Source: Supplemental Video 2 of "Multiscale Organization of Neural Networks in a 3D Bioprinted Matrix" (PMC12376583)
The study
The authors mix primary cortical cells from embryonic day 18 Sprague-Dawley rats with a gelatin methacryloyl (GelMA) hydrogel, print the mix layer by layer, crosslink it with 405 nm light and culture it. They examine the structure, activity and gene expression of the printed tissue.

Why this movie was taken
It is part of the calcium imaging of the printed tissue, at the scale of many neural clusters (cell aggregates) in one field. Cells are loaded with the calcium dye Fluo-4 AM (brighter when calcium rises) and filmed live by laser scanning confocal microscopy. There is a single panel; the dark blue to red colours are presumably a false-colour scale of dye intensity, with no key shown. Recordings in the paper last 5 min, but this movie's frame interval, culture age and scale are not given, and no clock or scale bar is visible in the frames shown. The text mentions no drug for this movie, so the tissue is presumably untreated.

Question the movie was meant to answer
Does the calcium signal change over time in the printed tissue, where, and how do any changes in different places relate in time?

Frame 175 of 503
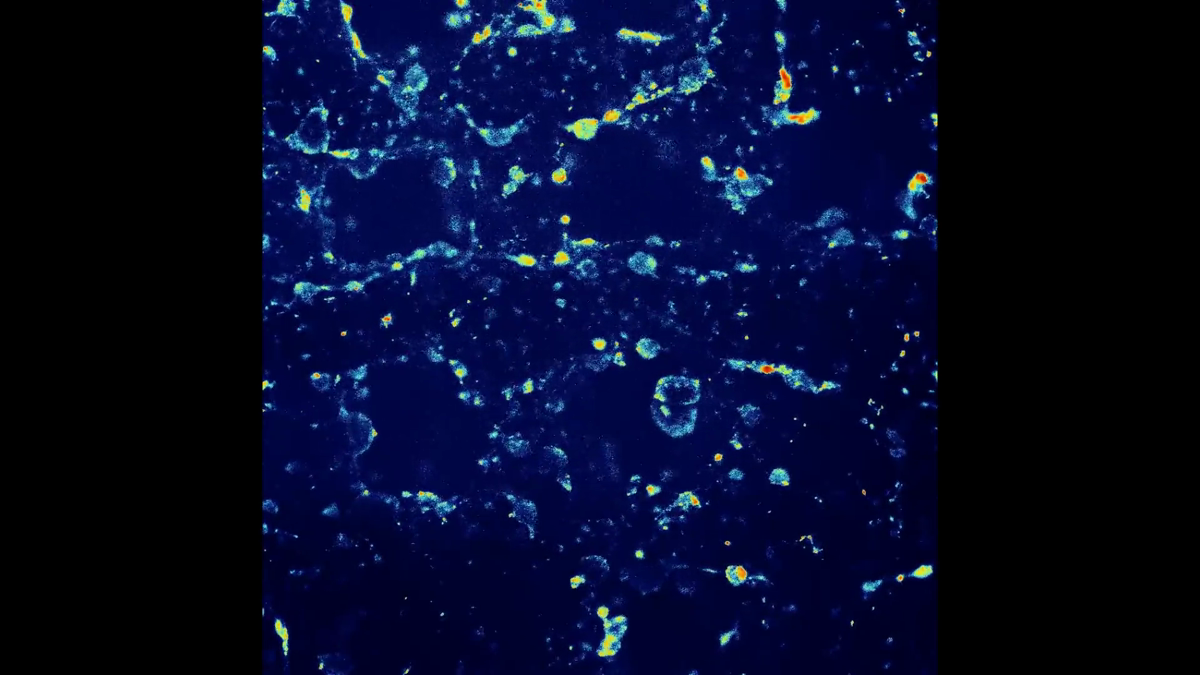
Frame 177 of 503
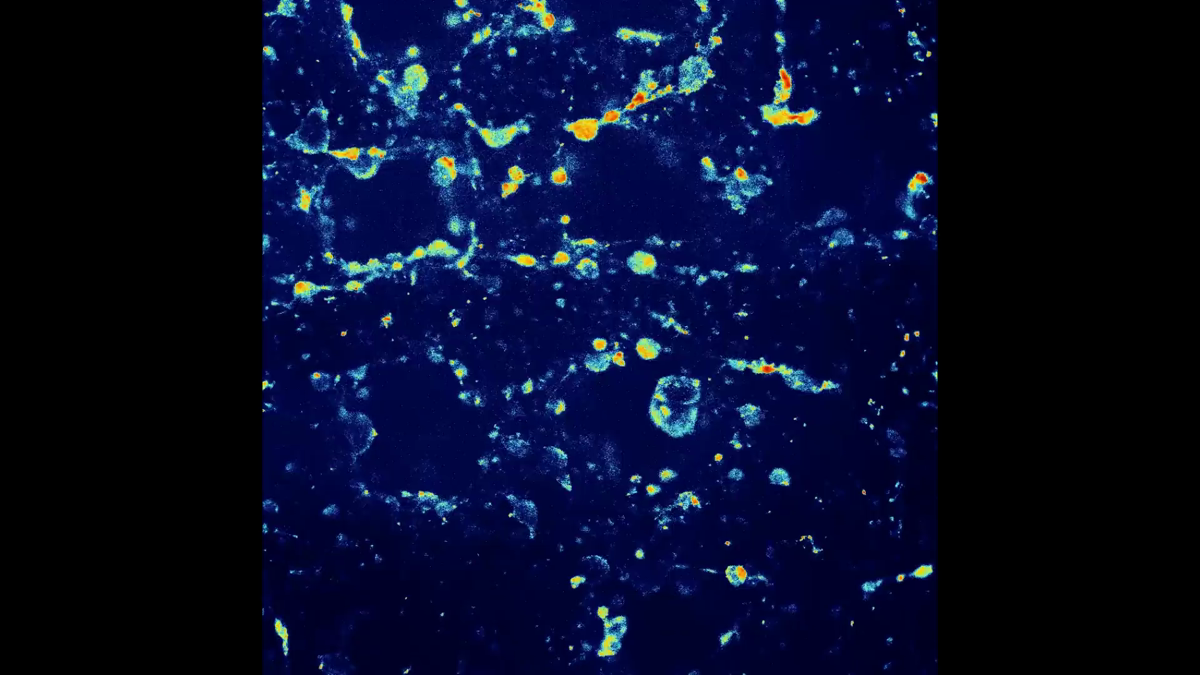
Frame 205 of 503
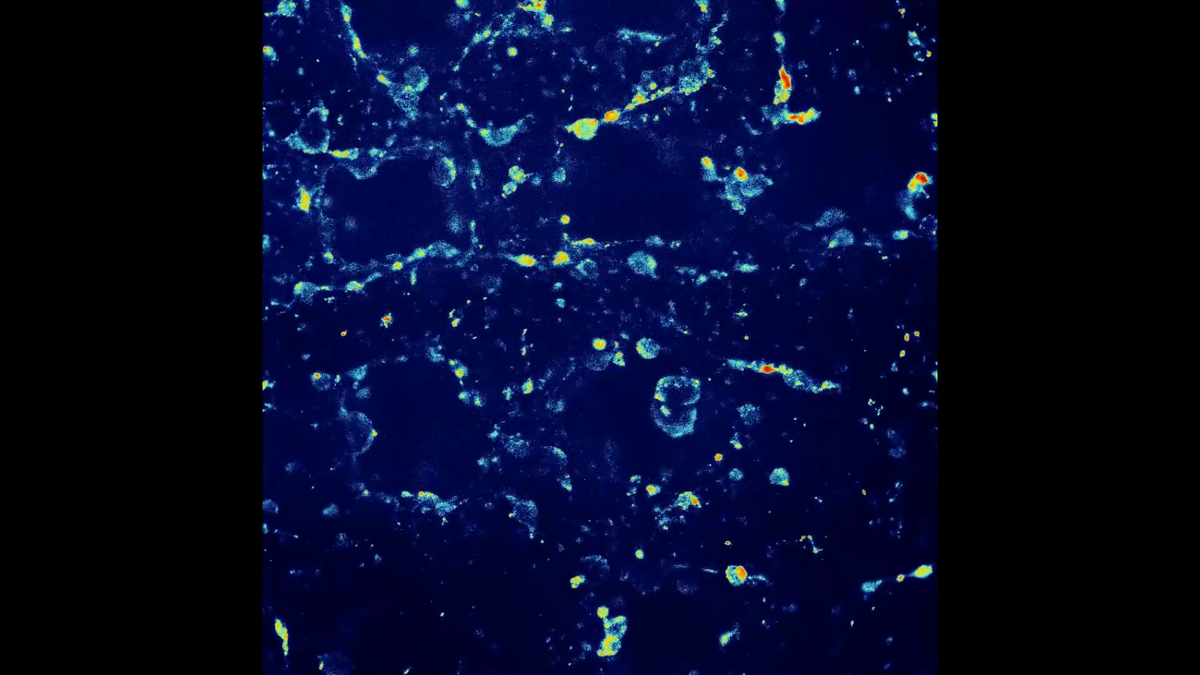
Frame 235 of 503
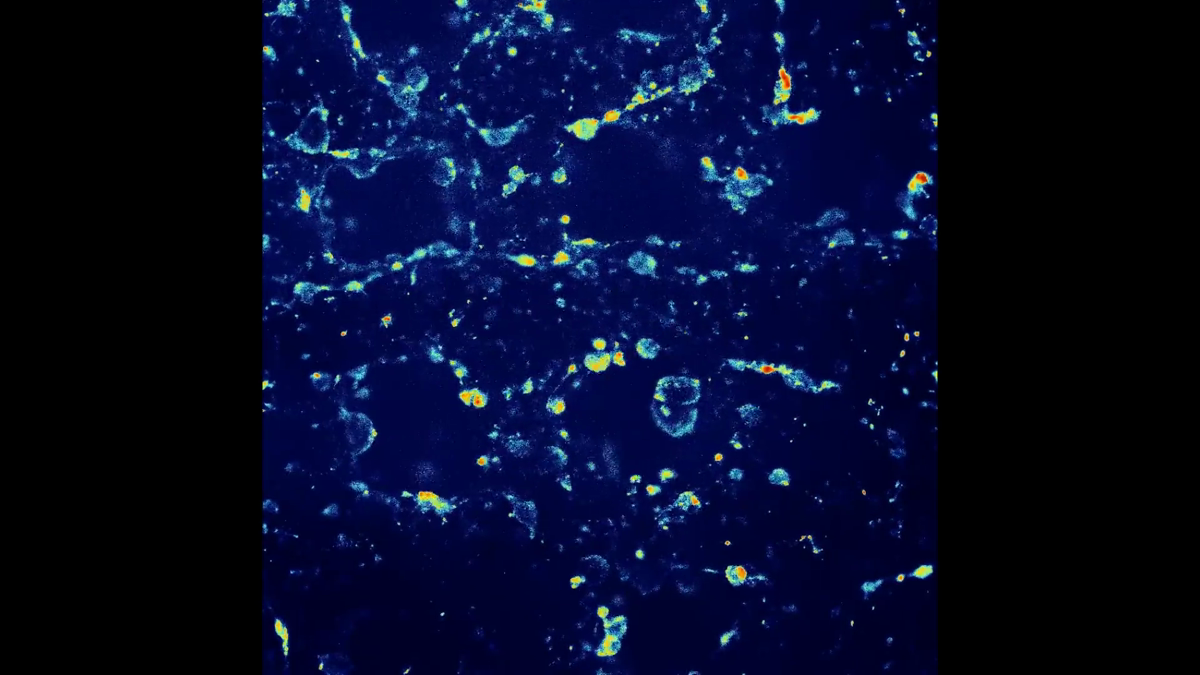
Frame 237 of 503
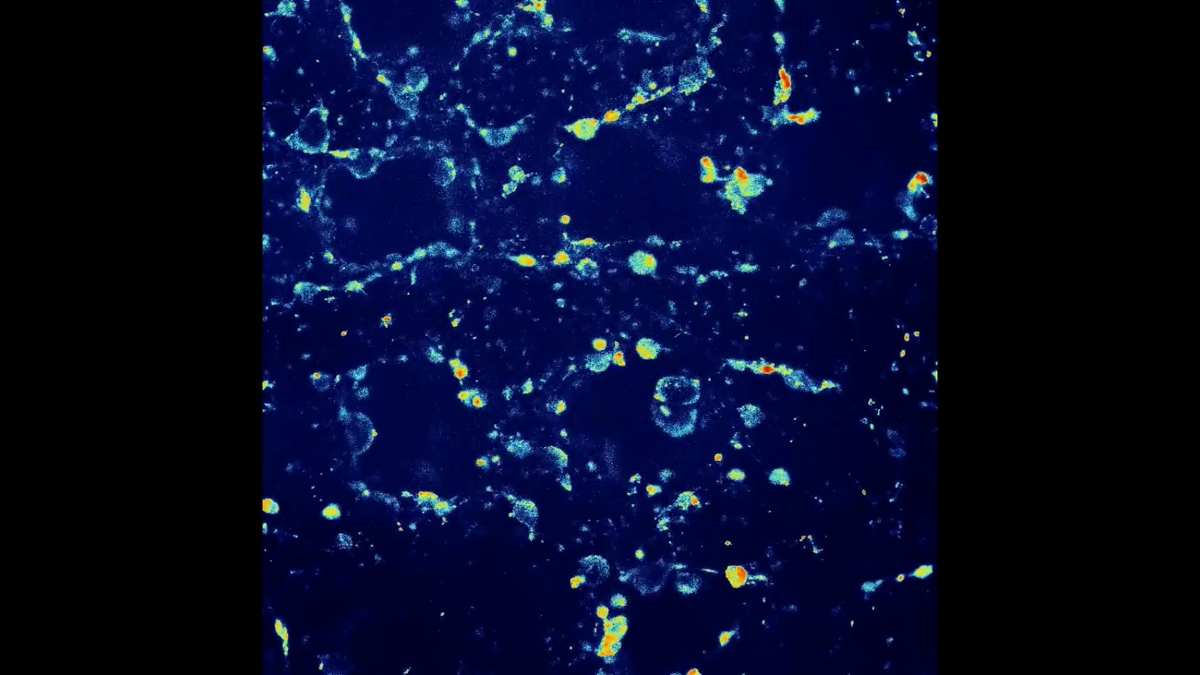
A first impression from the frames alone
A candidate leader cell: it fires one image before its same-height neighbours at 174-176, and its solo transients precede other bursts. Seen: at frame 175 this cell is high while the pair of round cells beside it, at almost the same height, and the oblique strand above it are at rest; they fire in the next image (176-177). My notes allowed the 174-176 order to be a scan effect. A line-by-line scan could separate the top-edge cells from the rest, but not this cell from neighbours on the same scan lines, so its lead looks real. It also fires alone at about 228, six frames before the lower burst at 234, and is high at 301, about eight frames before the burst at 309. Inference: it may be a highly excitable initiator, or a reporter of rising excitability. Against this, no solo transient was noted before 119, 391 or 466, and broad events are frequent enough for chance precedence.

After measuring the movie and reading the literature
Early-firing spot is no proven burst leader
One small round body in printed brain tissue lights up before its immediate neighbours in only 1 of the 4 bursts they share, and its 3 seemingly lone flashes each came with a fainter flash of a patch below it, so the movie does not show it to be a burst leader.

What speaks against the leader idea comes first. The round body leads its neighbours in 1 of 4 shared events and ties in the other 3. It is absent from 6 of 9 broad events. The decisive tests, stimulation or ablation, cannot be run on a movie.

The single lead is real in the pixels. At frame 174 the body is 21 MAD above rest while the pair beside it and the strand above are still; they rise in the next distinct image. Each image is repeated two or three times in the file, so this is one sample, about 1.5 s if the recording lasts five minutes (inferred). Body and pair lie on the same scan rows, so a plain raster does not explain it. Methods allow up to three focal planes per sequence, and the body was caught part-way up, at 0.65 of its next value, so a plane-order effect remains open. Seventeen other regions, all in the top band, start in the same image, so the body is not a unique first responder.

Its three solo transients (51, 228, 301) are not strictly solo. A fainter patch about 80 pixels below rises in the same image in 3 of 3, and in 6 of all 7 body transients; at 174 it follows one image later. It is the only other region of the 273 with all three. A specific pairing is suggested but not established. The patch often fires without the body, and the body then exceeds 2 MAD in only 3 of 7 cases. Their correlation of 0.51 outside body events drops to 0.24 without the patch peaks, the patch has a better-correlated region elsewhere, and such values are not rare among pairs at that distance. Coupling, common input and direction are untested.

The claim that solos foretell bursts is weak: 3 of 3 within seven images, 2 of 3 within three, P from 0.015 to 0.105 depending on choices made after seeing the data. Three of six lower bursts have no solo before them, and the body joins none of the six.

The source paper describes synchronized groups and plots extra local transients, without onset order in what I could see; Figs S5 and S6 could not be displayed. Its stroke figure summarizes firing and correlation only. Cluster initiators are already described in 2D clustered cultures, and leaders are defined by consistency, which is missing here. What remains is ordinary partial participation, in one body and one recording.

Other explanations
1. Burst leader or initiator (about 5%). For: lead in 1 of 4 shared events, also ahead of its own patch. Against: ties in 3 of 4; absent from 6 of 9 broad events; 17 other ROIs equally early at 174. Needed test (stimulate or ablate): cannot be run.

2. Reporter of rising excitability (about 10%). For: 3 of 3 solos followed by a lower burst within 7 images (circular shift P 0.015-0.06 by burst list). Against: 2 of 3 within 3 images (P 0.04-0.065) or 4 images (P 0.055-0.105); windows chosen after seeing the data, uncorrected; 3 of 6 lower bursts (119, 391, 466) have no solo before them.

3. Acquisition order (about 15%) for the one lead. A plain row or column raster fails for body against pair. But up to 3 z levels per sequence are allowed; if planes were projected, a body in a later-read plane would seem one image early, and its part-way rise at 174 (0.65 of 176) fits. Against: many top-band ROIs were already at 0.8-1.6 of their 176 value, so the plane story must cover them too. Cannot be tested without plane timing.

4. Noise, codec or colour-map artefact (<1%): jumps of 21-29 MAD with decay over several distinct images.

5. Chance body-patch overlap (about 5% for the solos). A shifted body train matches some ROI in 3 of 3 in 4 of 199 shifts, 2%, but the patch is among the busier ROIs (12 onsets, 17 low-threshold peaks).

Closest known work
Nearest: PMC4154651 (opened at passages). Clustered cortical cultures, calcium imaging; each burst is started by a particular cluster that triggers those downstream; initiation does not depend on cluster size. Same: clusters, partial sequences. Differs: 2D, imaging made to resolve delays, hundreds of bursts. Left as new here: only that a comparable pattern is seen in one printed 3D tissue; no new principle.
PMC6554329 (opened at passages): alternating burst initiation zones in areas of moderate activity; apparent leaders at a field edge may reflect origins outside it, which is a caution for the top-band onset at 174. Differs: electrode arrays, 2D.
PMC3704672 (opened): major burst leaders, defined by consistently firing first and probed by stimulation; this body leads 1 of 4.
PMC10534818 (opened at passages): 3D neuron clusters, calcium imaging, separates subnetwork from network bursts.
PMC5220075 (opened, one passage): introduction notes more localized bursts with age.
Search abstracts only: PMC3010988, PMC3704913.

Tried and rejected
Scan edge inside the body: none. Search for repeated leaders: of 273 ROIs, 3 lead two of nine broad events and none leads more. Precedence by circular shift: P 0.015-0.105 over nine window and burst-list choices, uncorrected, not accepted. Body-patch coupling as a firm claim: weakened after a lower-threshold recount (3 of 7 patch-only peaks, not a bump in all 5) and by the correlation controls. My earlier wording that the patch explains weak body responses in general is withdrawn. ROI detection admits noise onsets, several per quiet image, so small leader counts mean little. A third spot in the averaged solo map (x477,y151) was active only at 301. The colour-to-value conversion is monotone by construction but not checked against a key, so amplitudes are relative.

